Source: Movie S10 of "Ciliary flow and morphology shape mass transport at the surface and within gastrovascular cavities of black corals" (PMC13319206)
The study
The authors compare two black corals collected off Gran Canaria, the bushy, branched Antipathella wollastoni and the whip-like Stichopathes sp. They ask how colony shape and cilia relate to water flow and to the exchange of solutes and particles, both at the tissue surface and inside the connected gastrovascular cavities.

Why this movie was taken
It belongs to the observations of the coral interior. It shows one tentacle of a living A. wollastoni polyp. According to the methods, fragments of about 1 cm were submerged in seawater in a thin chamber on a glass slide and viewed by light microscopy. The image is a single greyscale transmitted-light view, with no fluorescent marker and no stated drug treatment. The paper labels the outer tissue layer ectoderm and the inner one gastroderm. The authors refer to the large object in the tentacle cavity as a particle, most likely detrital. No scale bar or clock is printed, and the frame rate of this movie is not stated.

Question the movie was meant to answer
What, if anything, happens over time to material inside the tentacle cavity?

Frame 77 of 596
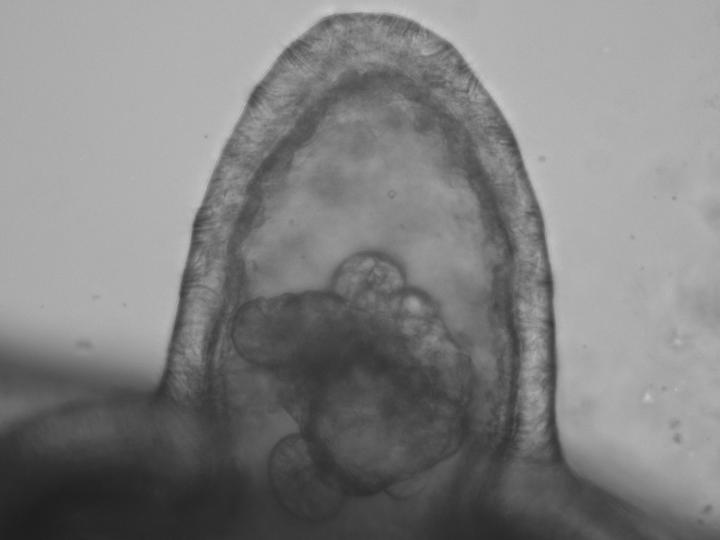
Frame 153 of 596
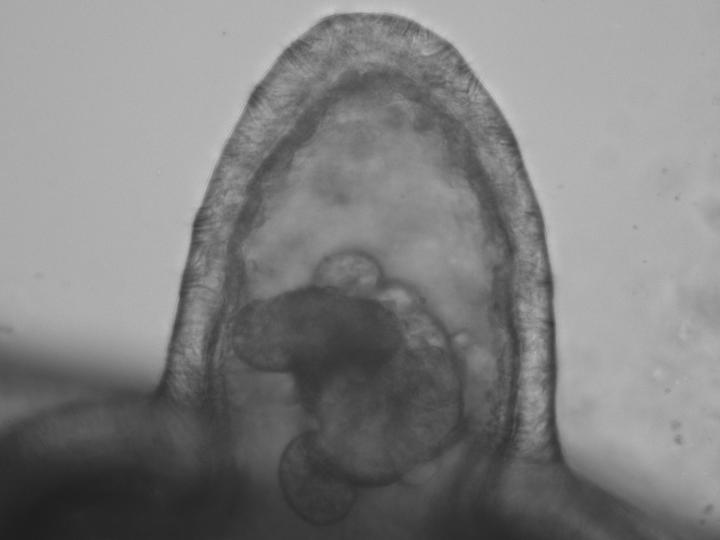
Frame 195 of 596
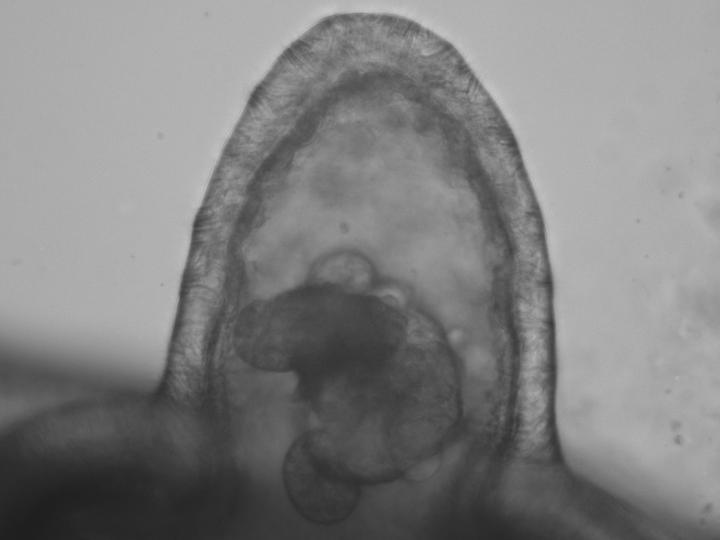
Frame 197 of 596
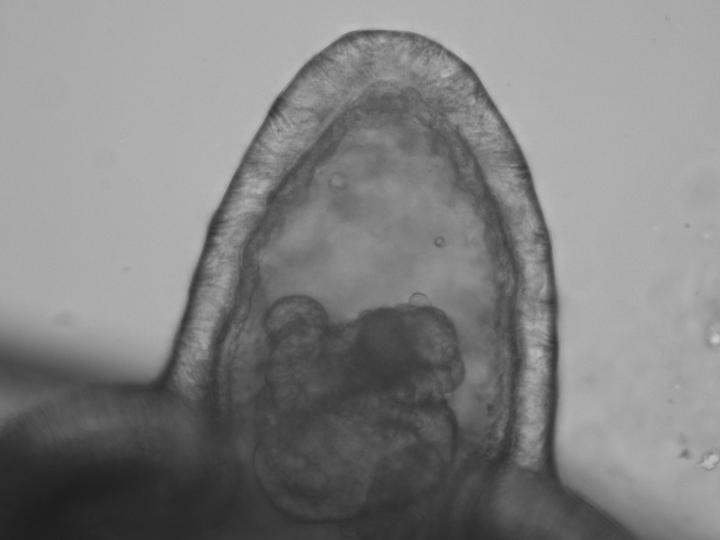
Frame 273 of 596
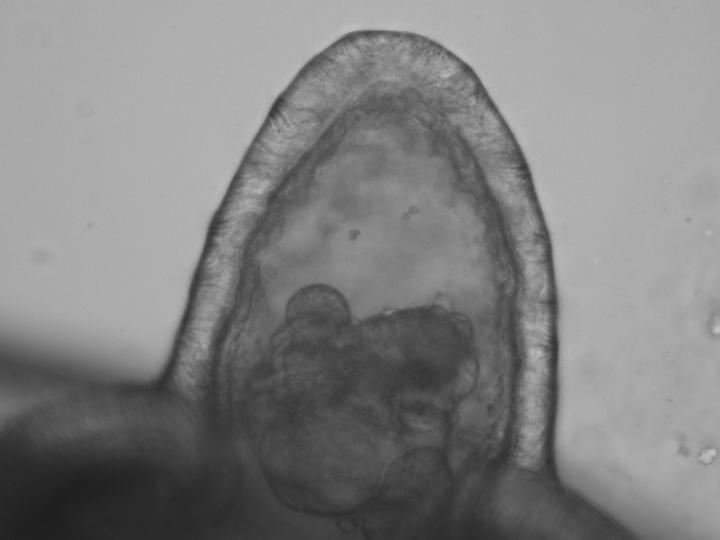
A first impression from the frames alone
Turning speed depends on orientation: slow with the long lobe toward either side wall, fast when the mass is compact or end-on. Seen: the face barely changes at about 136-195, with the long lobe beside the near gastroderm. It changes slowly at 197-273, with a dark lobe toward the opposite wall, changes fast at about 340-408, when lobes stack along the light path, and slows again at 577-595 in an orientation like the first stall. Established: an elongated body in shear turns slowly when aligned with the flow and fast when crossing it. Inference: such a shear-driven tumble, or a lumen flattened by the thin chamber that adds wall drag twice per turn, could give this rhythm without any change in ciliary beating. Projection exaggerates it, since lobes at the side extremes shift little on screen, but the near-frozen face at 187-195 suggests a real slowing.

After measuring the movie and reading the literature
Clump inside coral tentacle turns unevenly
One large clump turning inside one black coral tentacle really does slow from brisk turning to near standstill while small particles above it keep drifting, but the film covers too few turns to show that its orientation sets the speed.

The test this claim needs, true turning speed against orientation over several turns, cannot be run here: there is one clump, one tentacle and two short clips. The nearest substitute was ambiguous. What follows is therefore a confirmed unevenness with an untested cause.

The clump does not turn steadily, in 2 of 2 clips. Following small patches of its surface, clip 1 (frames 1-195) falls from 0.52 to 0.057 px/frame; clip 2 (197-596) rises from about 0.16 to 0.65 and ends near 0.18. Static wall reads 0.004-0.010, so the near-stall is slow motion and not noise. Both trends lie inside unbroken clips, so the splice cannot make them.

Orientation fits in part. The clump is fastest when its outline is narrowest (1 of 1). With the long lobe toward the left wall, block motion slows in 2 of 2 passages, but only one becomes a deep stall; the other speeds up again to 0.31 at frame 574, and its texture change does not decline. At the right-hand extreme the clump is already accelerating and clear of the wall (0 of 1 slow). 'Slow at either wall' is not supported.

Clip 2 passes again through the views that begin clip 1, taking 1.1-1.4 times as many frames. Later, most regions suggest clip 2 crosses the stall view several times faster, but the lower half suggests clip 2 ended before reaching it. Tilt differs between clips.

Flow above the clump has not stopped: particle medians are 0.89-1.17 px/frame in the last three quarters of clip 1, against 0.72 in the first. A general loss of drive is unlikely; a local change at the clump is not excluded. Inference: a tumbling object of outline ratio 1.7 could show about a 4.7-fold swing on screen, enough for clip 2, not easily for clip 1. Shape with close wall approach is my best guess (45%), against slowing with time or pose (35%).

The source paper mentions only a large, probably detrital particle, and Fig. S6 is a still of the stalled view. No rotation appears in the passages searched. The nearest opened work is on the molluscan crystalline style, which also turns unevenly. What is left as new is one uneven turn in a coral tentacle. No other movie opened shows such a clump (0 of 3).

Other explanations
1. Slowing set by time, tentacle pose, tilt, settling or local adhesion, not by orientation. About 35%. For: a check and the whole, upper, left and coarse matches in a check put clip 1 frames 97-193 within clip 2 frames 565-589 (96 frames against 8-24), so similar views are crossed several-fold faster in clip 2; speeds there are 0.18-0.31 against 0.06-0.17. Against: correlations are only 0.4-0.8; the lower half reaches clip 2 frame 589 already at clip 1 frame 81, which would put the stall beyond clip 2's end; tilt differs between clips.
2. Local change in ciliary beating near the mass. About 10%. For: gastrodermal cilia are not resolved, so not excluded. Against: upper-lumen particles keep moving.
3. Projection alone at constant angular speed. About 5%. Against: expected effect about 1.7-fold; the near face drops 9-fold.
4. Splice or frame-rate artefact. About 5%. Against: the 9-fold fall and the 4-fold rise each lie inside one clip; pulse rate is equal in both.
5. A symmetric tumble with two equal stalls, as first written: disfavoured by the right-hand extreme (0 of 1 slow).

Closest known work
Nearest opened: PMC13682894 (keyword passages), the molluscan crystalline style, a rod turned by cilia in a digestive sac. Same: cilia-driven rotation of a large object in a gut cavity at variable speed; older work it quotes describes gradual slowing, pauses and restarts. Differs: mollusc, dedicated organ; the quoted pauses accompany reduced ciliary activity, whereas here particles above the clump keep moving; no orientation dependence in the passages read. What is left as new: one instance of a large mass turning unevenly in a coral tentacle.
PMC13319206 (source paper, opened): internal flow and the mass, without its rotation in the passages read.
PMC7231323 (abstract only): simulated aggregates with angular velocities mapped for several orientations; makes orientation-dependent turning ordinary physics; no cilia or cavity.
PMC5869621 (abstract only): modelled nanorods in shear near a wall; far smaller, not biological.
Searches for rotating masses in cnidarian tentacles or cavities returned no such report in titles and abstracts.

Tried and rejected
Mirror-image matching for half-turn pairs: correlations about 0.27-0.47 and inconsistent half-turns; not used. Matching views between clips: clip 1 frames 1-33 map to about 489-541, with clip 2 taking about 1.1-1.4 times as many frames, but mid-clip matches jump backward in the whole and right-half regions at frames 49-65 and late ones differ by region; undecided. Raw frame differences were dominated by noise, and were replaced by block motion with a static-wall control. Water-particle speeds outside varied too much to serve as a clock (0.28-1.08 px/frame). A matching run that returned nothing was rerun lighter. S8 and S9 show dark bodies at tentacle bases, but stage and focus move and no free turning mass could be identified.

